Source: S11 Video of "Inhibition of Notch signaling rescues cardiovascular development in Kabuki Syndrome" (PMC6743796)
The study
The authors made zebrafish lacking kmt2d, the gene most often mutated in Kabuki Syndrome, and examined heart and blood vessel development, with and without DAPT, a drug that blocks Notch signalling.

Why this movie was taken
It is one of four matched movies (wild type or kmt2d mutant, DMSO or DAPT). This one is the wild-type DMSO (solvent control) animal; the wild-type group may include heterozygotes. Treatment ran from 1 to 2 dpf and was washed out; imaging began at 3 dpf. tg(kdrl:GFP) marks endothelial cells. Live confocal maximum projection, grey scale inverted, so darker means more GFP. Single panel, lateral view, head to the left, centred on the region where the aortic arches develop; no structures are labelled in the frames. Images were taken every 20 min for about 10 h, but the file has only 20 frames, so the real time per frame is unsure; no clock is printed. Scale bar 50 µm.

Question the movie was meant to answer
How are the vessels of the aortic arch region arranged in a solvent-treated wild-type animal, and what, if anything, do they and their endothelial cells do over this period?

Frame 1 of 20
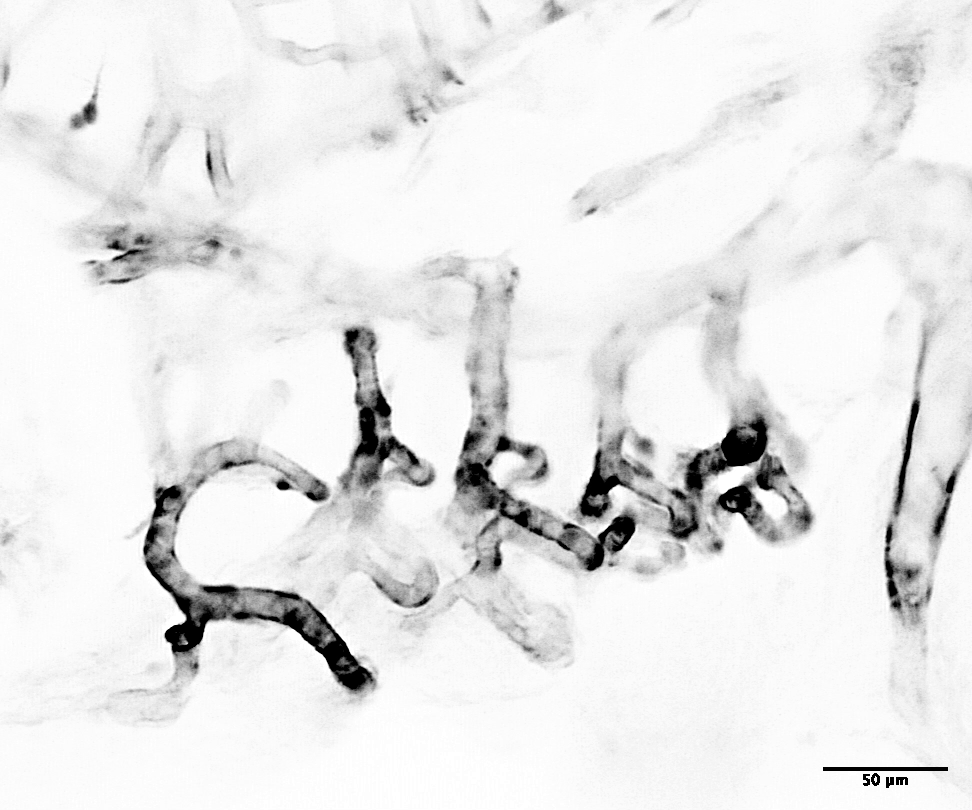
The vessels filmed here are the pharyngeal arch arteries and their branches. In zebrafish at this age, the heart pumps blood into the ventral aorta, and paired arch arteries carry it dorsally through the pharyngeal arches to the lateral dorsal aortae, supplying head and trunk. The posterior arches later feed the gills. Endothelial cells build these tubes by sprouting, fusing and opening lumens. Notch generally restrains sprouting, while Kmt2d, a histone H3K4 methyltransferase, helps activate genes. This solvent-treated wild-type animal is the baseline for asking how kmt2d loss and earlier Notch blockade alter the network.

The network already looks well formed: kdrl:GFP outlines many tubes as dense walls around paler interiors, consistent with open lumens, although flow itself is not visible. Several roughly parallel arch vessels rise dorsally, at least one clearly joining a broad longitudinal vessel, probably the lateral dorsal aorta. Anteriorly, a curved vessel is probably a mandibular-arch derivative, while short hooked branches crowd the posterior arches and may be early gill-related loops. The large vertical vessel farthest back is probably a cardinal vein. Dense patches along the tubes are probably thick endothelial cell bodies. Blunt ends could be growing tips, or vessels turning out of the projected depth; later frames must decide.

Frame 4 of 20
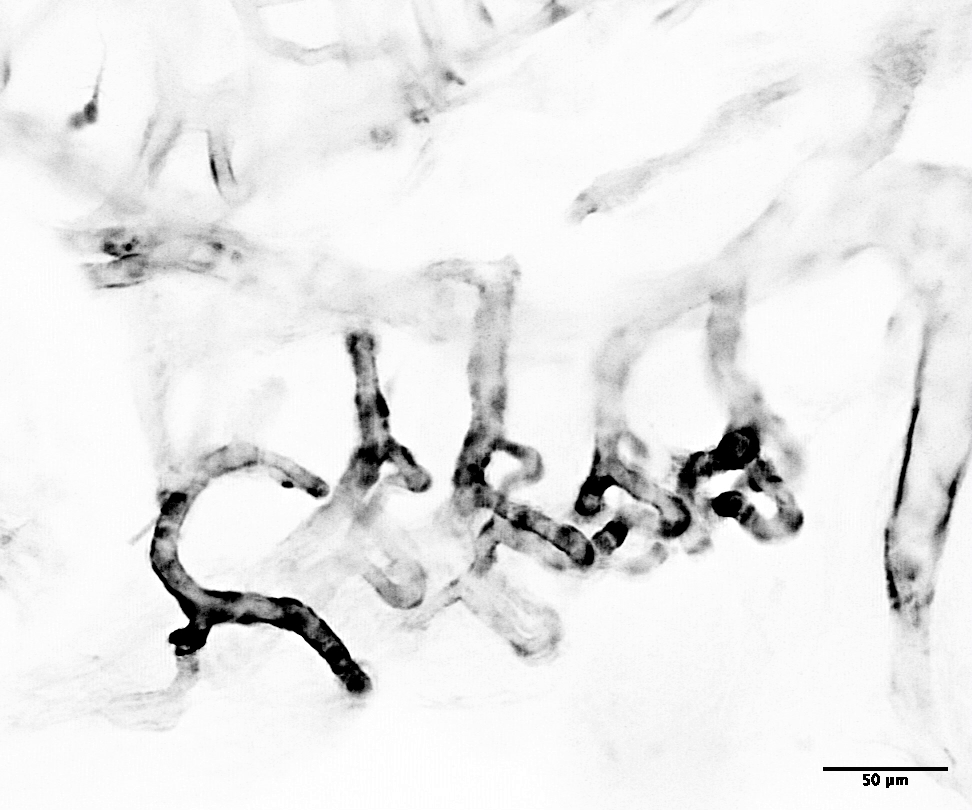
The arch network keeps its layout over this interval. Every arch vessel, junction and hooked branch can be matched to its earlier self, and the tubes keep their pale interiors, so I see no new sprout, fusion or regression. None of the blunt ends clearly lengthens, which weakens the idea that they are actively growing tips. The hooks on the first two arches already curve back toward their parent vessels as pale limbs, so they look like small loops rather than sprouts.

What does change is position. The ventral loops of the more posterior arches shift together by 3-4 µm toward the head, while the front of the curved anterior vessel moves about 2 µm the other way. The posterior arch roots on the lateral dorsal aorta stay within about 1 µm, but the anterior end of that aorta sinks about 2 µm ventrally. Endothelial migration would probably move branches individually, so this graded, shared displacement more likely means the vessels are carried by the surrounding pharyngeal tissue, through growth, jaw or arch posture, or settling in the mount.

Behind the long oblique branch of a middle arch, a paler parallel limb now shows more clearly, so its rounded end is probably a hairpin turn in depth, as expected of a gill-type loop.

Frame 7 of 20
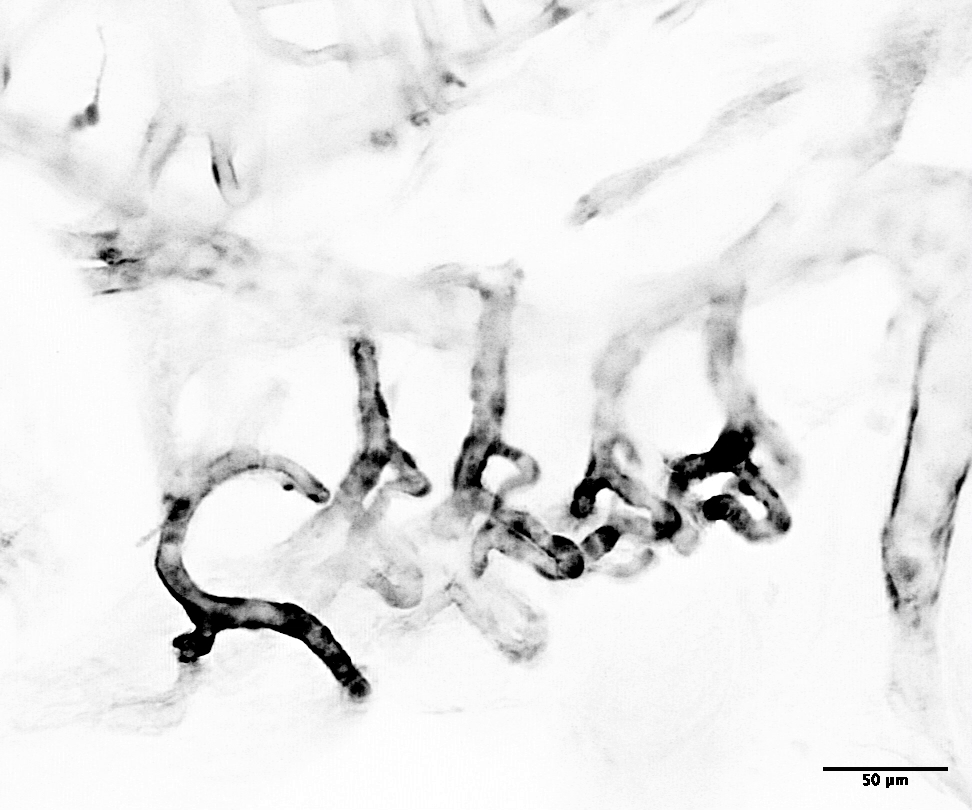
The arch vessels keep the same connections, but the posterior loops go on turning within the pharynx, which exposes more of their three-dimensional path. Their ventral ends move about another 4 µm toward the head, while their dorsal roots keep their place along the head-tail axis and sink only 1-2 µm. The front of the curved anterior vessel moves about 2 µm tailward and 2 µm ventrally. That gradient fits tilting of whole arches by tissue growth or posture better than migration of individual endothelial cells.

The long oblique branch of the middle arch now shows two limbs side by side, meeting at a rounded end. A hairline unlabelled slit bordered by a dense wall begins to part them, which strengthens the hairpin reading. Behind it, the pale limb linking a short segment to the next arch's loop becomes easier to follow; it has been faintly visible from the start, so it is not a new fusion.

At the last arch's junction, a rounded profile with a paler centre becomes a solid wedge of kdrl:GFP, probably a tube first seen end-on and now turning side-on. Fine spikes nearby could be filopodia, but they were faintly present before and no sprout has extended from them.

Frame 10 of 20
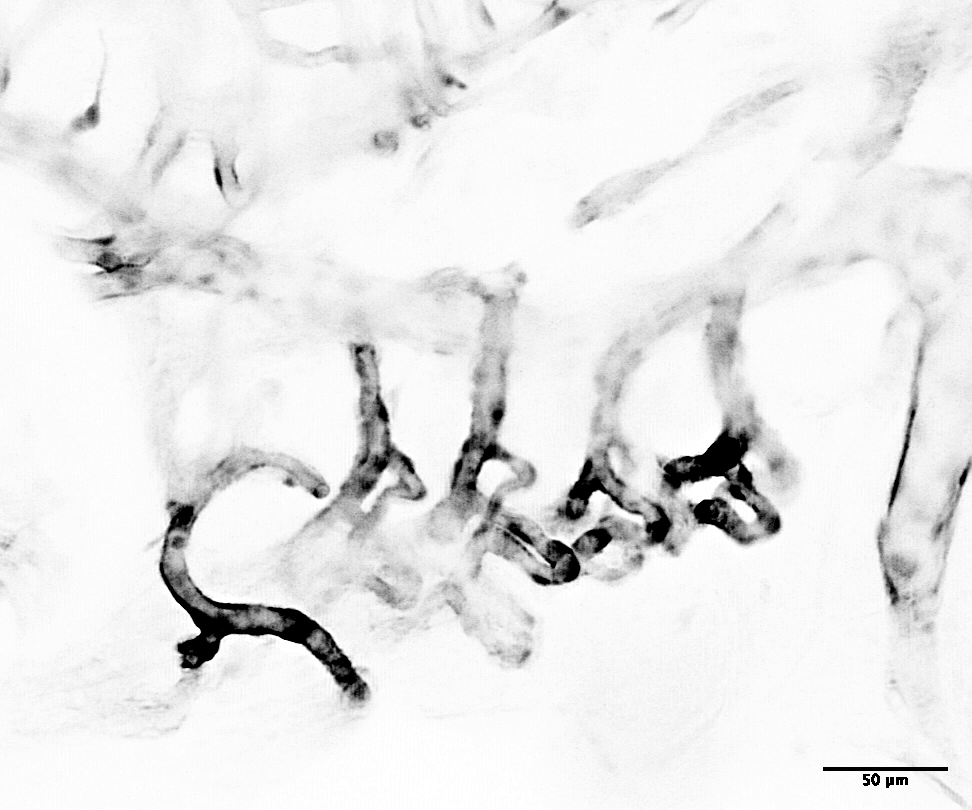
The posterior arch vessels keep their connections and go on tilting within the pharynx. The last arch's loops move about another 4 µm toward the head and the middle arch's hairpin about 2 µm, while their dorsal roots shift mainly ventrally, by 1-2 µm. The curved anterior vessel continues tailward and ventrally, so carriage by surrounding tissue still explains the motion best.

In the middle arch, the kdrl:GFP-free slit between the hairpin's limbs lengthens and clears, so they are probably distinct tubes with tissue between them. The hook above sends its pale return limb, visible from the start, across the root of the oblique branch and apparently on toward the hairpin's lower limb. Behind it, the short segment and its link outline a ring. These paths come into view gradually as the arches turn, so fusion need not be invoked, though a projection cannot exclude it.

Endothelial GFP also changes locally. A dense spot on the posterior wall of the second arch vessel has become compact, while a dense body beside the dorsal limb of the anterior vessel fades. These may be cells changing shape or turning in depth. The fine spikes in the last arch and the blunt anterior spur have not lengthened, which argues against active sprouting there.

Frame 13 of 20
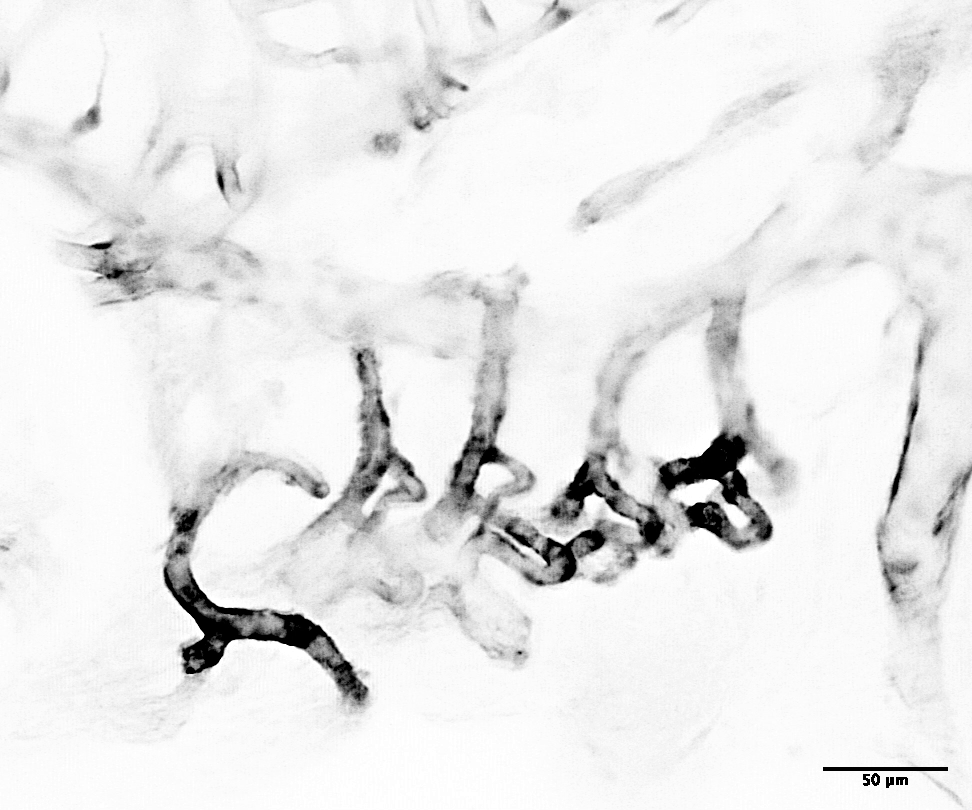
The arch arteries keep the same connections, and their ventral loops are carried another 1-3 µm toward the head, most in the last arch, while their dorsal roots hold their place along the head-tail axis. The anterior vessel edges about 2 µm tailward and 2 µm ventrally, so tilting of the pharyngeal tissue remains the best explanation. As the arches turn, the unlabelled slit between the hairpin's limbs widens slightly, to about 2.5 µm, further supporting two separate tubes.

In the last arch, the end of the upper hook is still bent ventrally, as it has been from the start. A pale limb descends from it toward the lower loop, passing beside or behind the loop of the arch in front. The two may be parts of one loop, but their overlap prevents tracing a continuous tube, so this does not show fusion. The fine spikes at the hook have become shorter rather than extending.

A dense spot on the wall of the second full-length arch vessel fades while the vessel barely moves. An endothelial cell body has probably flattened or shifted along the wall, although rotation or GFP fluctuation could also explain it. The anterior spur still does not lengthen, so the control network appears largely stable, with at most local endothelial adjustments.

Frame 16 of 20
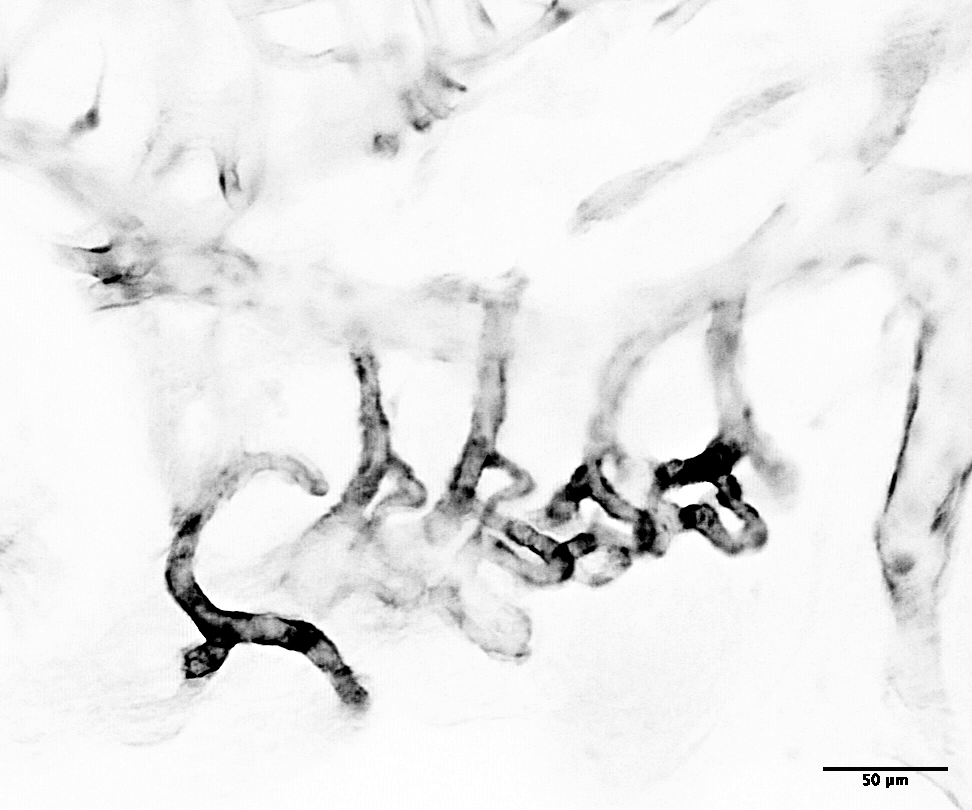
The arch network keeps its connections while its posterior loops go on tilting, now more slowly: the last arch's ventral ends move about 2-3 µm toward the head and the dorsal roots shift only slightly, mainly ventrally. The turn makes the pale kdrl:GFP limb between the last arch's upper hook and lower loop easier to see, and it now reaches the dense end of the lower loop. Because this limb has been faintly present all along, it is more likely part of an existing closed loop than a new fusion, though overlap with the arch in front is possible. The fine spikes at the hook are no longer evident, so they did not lead a lasting sprout here.

In the second full-length arch vessel, a thin dense streak appears partway up the posterior wall by frame 14 and is still there at frame 16, where the vessel hardly moves. This is probably a flattened endothelial cell seen edge-on, which again suggests small shifts of cells along the wall.

The dorsal limb of the curved anterior vessel is fading although the arch arteries behind it are not fading in the same way. It may be turning out of the imaged depth or losing GFP locally. The anterior spur does not lengthen, and its paler centre is clearer, more like a lumenized side branch than a sprouting tip.

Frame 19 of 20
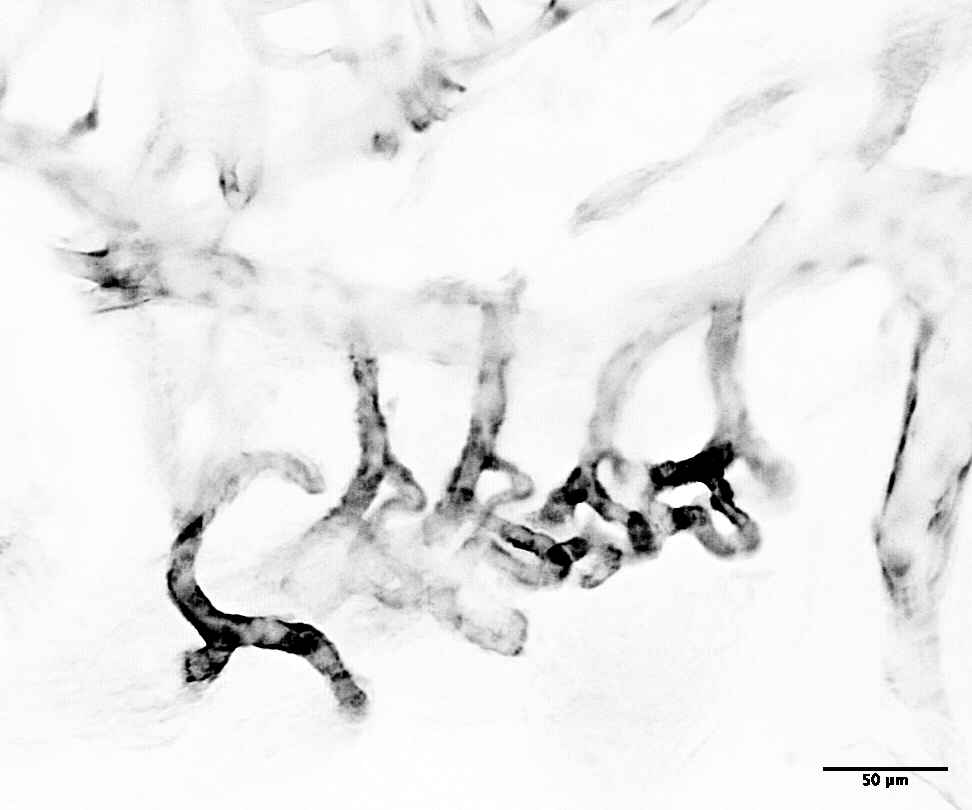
The arch network remains connected to the end of this stretch, with no clear sprout, fusion or loss. The last arch's ventral loops move about another 3 µm toward the head beneath dorsal roots that shift little along that axis, so surrounding tissue is probably still tilting them. The pale limb between its upper hook and lower loop remains visible, consistent with a closed loop.

In the middle arch, the unlabelled slit between the hairpin's limbs stays open, about 3 µm wide along much of its length, so its two tubes remain separate. What narrows is the ring behind the hairpin: the next arch's loop is carried forward until its dense segment abuts the hairpin's bend. Further turning probably brings these vessels into line, although a real change in spacing cannot be excluded.

Endothelial GFP also changes locally. A rounded body at the cardinal vein wall is compact at frame 17 and more diffuse at frames 18-19, but its outline has varied before, so this need not be a lasting flattening of a cell. The streak on the second full-length arch vessel weakens and breaks up, so it marks only a transient change in cell shape, position or GFP. The dorsal limb of the anterior vessel keeps fading, and its spur still does not extend.

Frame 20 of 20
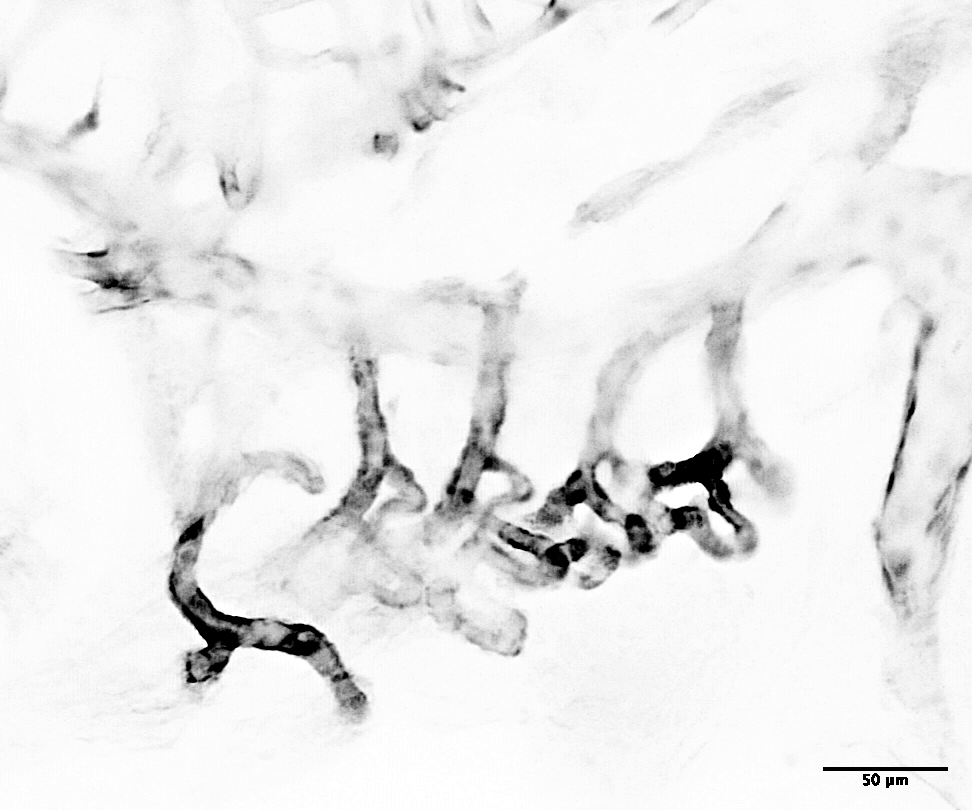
The arch network ends the movie with the connections it had at the start, so this control animal is mainly maintaining a plumbing system built earlier. In this last step, the last arch's ventral loops shift only about another 1 µm toward the head while their dorsal roots barely move, so carriage by the pharyngeal tissue still explains the motion. The hairpin's limbs remain separated by an unlabelled slit, and the pale limb linking the last arch's hook and loop persists. The anterior spur has not lengthened, and the dorsal limb of its parent vessel is now much fainter than at the start.

Most tubes keep pale interiors between kdrl:GFP-positive walls, consistent with open lumens. GFP in the last arch's upper hook is too dense to judge its lumen, and flow is never visible.

Endothelial cells probably adjust shape or position locally, but such changes can be brief: the rounded body at the cardinal vein wall, diffuse a moment ago, is more compact again. I see no clear sprouting, fusion or regression. Slow remodelling could escape this short window, and one animal cannot define the wild-type range.

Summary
In larval zebrafish, the arch arteries carry blood from the ventral aorta through the pharyngeal arches to the lateral dorsal aortae. Here, kdrl:GFP shows this network already built when filming begins at 3 dpf: arch vessels, hooked branches and mostly pale interiors consistent with open lumens. Absolute times are unsure, since 19 intervals at 20 min give about 6.3 h, not 10 h.

The posterior ventral loops move toward the head, about 15 µm in the last arch by frame 13 and 20 µm by frame 20, while their dorsal roots hold their head-tail position. The front of the curved anterior vessel moves about 10 µm tailward, so the arch region shortens from about 242 to 212 µm in this view. Its anterior part also sinks ventrally by roughly 10 µm, its posterior roots by about 5 µm. Surrounding tissue probably tilts the arches through growth, posture or settling in the mount. This turning parts the limbs of a hairpin in the middle arch, which stay separate to the end, and clarifies limbs of other loops that were already faintly visible. I see no clear sprouting or fusion, and endothelial changes are local and tentative.

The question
The movie answers this partly. Arrangement is fairly clear: serial arch vessels, at least three reaching the lateral dorsal aorta, bear hooks and loops, with a curved vessel anteriorly, probably the opercular artery, known to partly cover the first gill artery (PMC12517346). Over the period the layout is largely maintained while whole arches tilt (compare frames 1, 13 and 20). In other zebrafish filmed from 3 dpf, a first gill loop forms by sprouting within about 4 h and joins its neighbour by about 16 h (PMC12517346). The loops here may therefore be early filament loops caught between such steps, although the window could miss slow fusion. Landmarks in three matched animals did not show this inward shortening, so it may be particular to this animal or its mount. Endothelial cells may shift or flatten along walls, but single cells cannot be followed. Vessel identities are inferred, flow is invisible, and one animal cannot define the wild-type range.

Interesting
1. The second arch artery narrows in projection, from about 16 to 12 µm across its dorsal part, and the last from about 14 to 11-12 µm, whereas the third hardly changes (frames 1-20). This could be a response to reduced flow, or oval tubes turning. Confidence in the narrowing is moderate, in its cause low. Cross-sections from z-stacks, with blood-cell imaging, would test it.

2. The anterior vessel's dorsal limb fades, its tip falling to about 40% of its early GFP signal, while the second arch artery and lateral dorsal aorta do not. A pale ventral tube leading from its spur fades gradually too, still traceable around frame 10 and very faint by frame 20. They may have turned out of depth, lost GFP or begun to regress. Deeper stacks, angiography and an endothelial nuclear marker would distinguish these.

3. In the last arch, a dense rounded junction becomes a solid-looking bar of kdrl:GFP (frames 1-20). The early round profile with a paler centre suggests a tube seen end-on that turns side-on, although endothelial crowding or a narrow lumen is possible. I am confident of the change, less so of its meaning. Nuclear and junction markers, with dye in the blood, would reveal cell number and lumen.

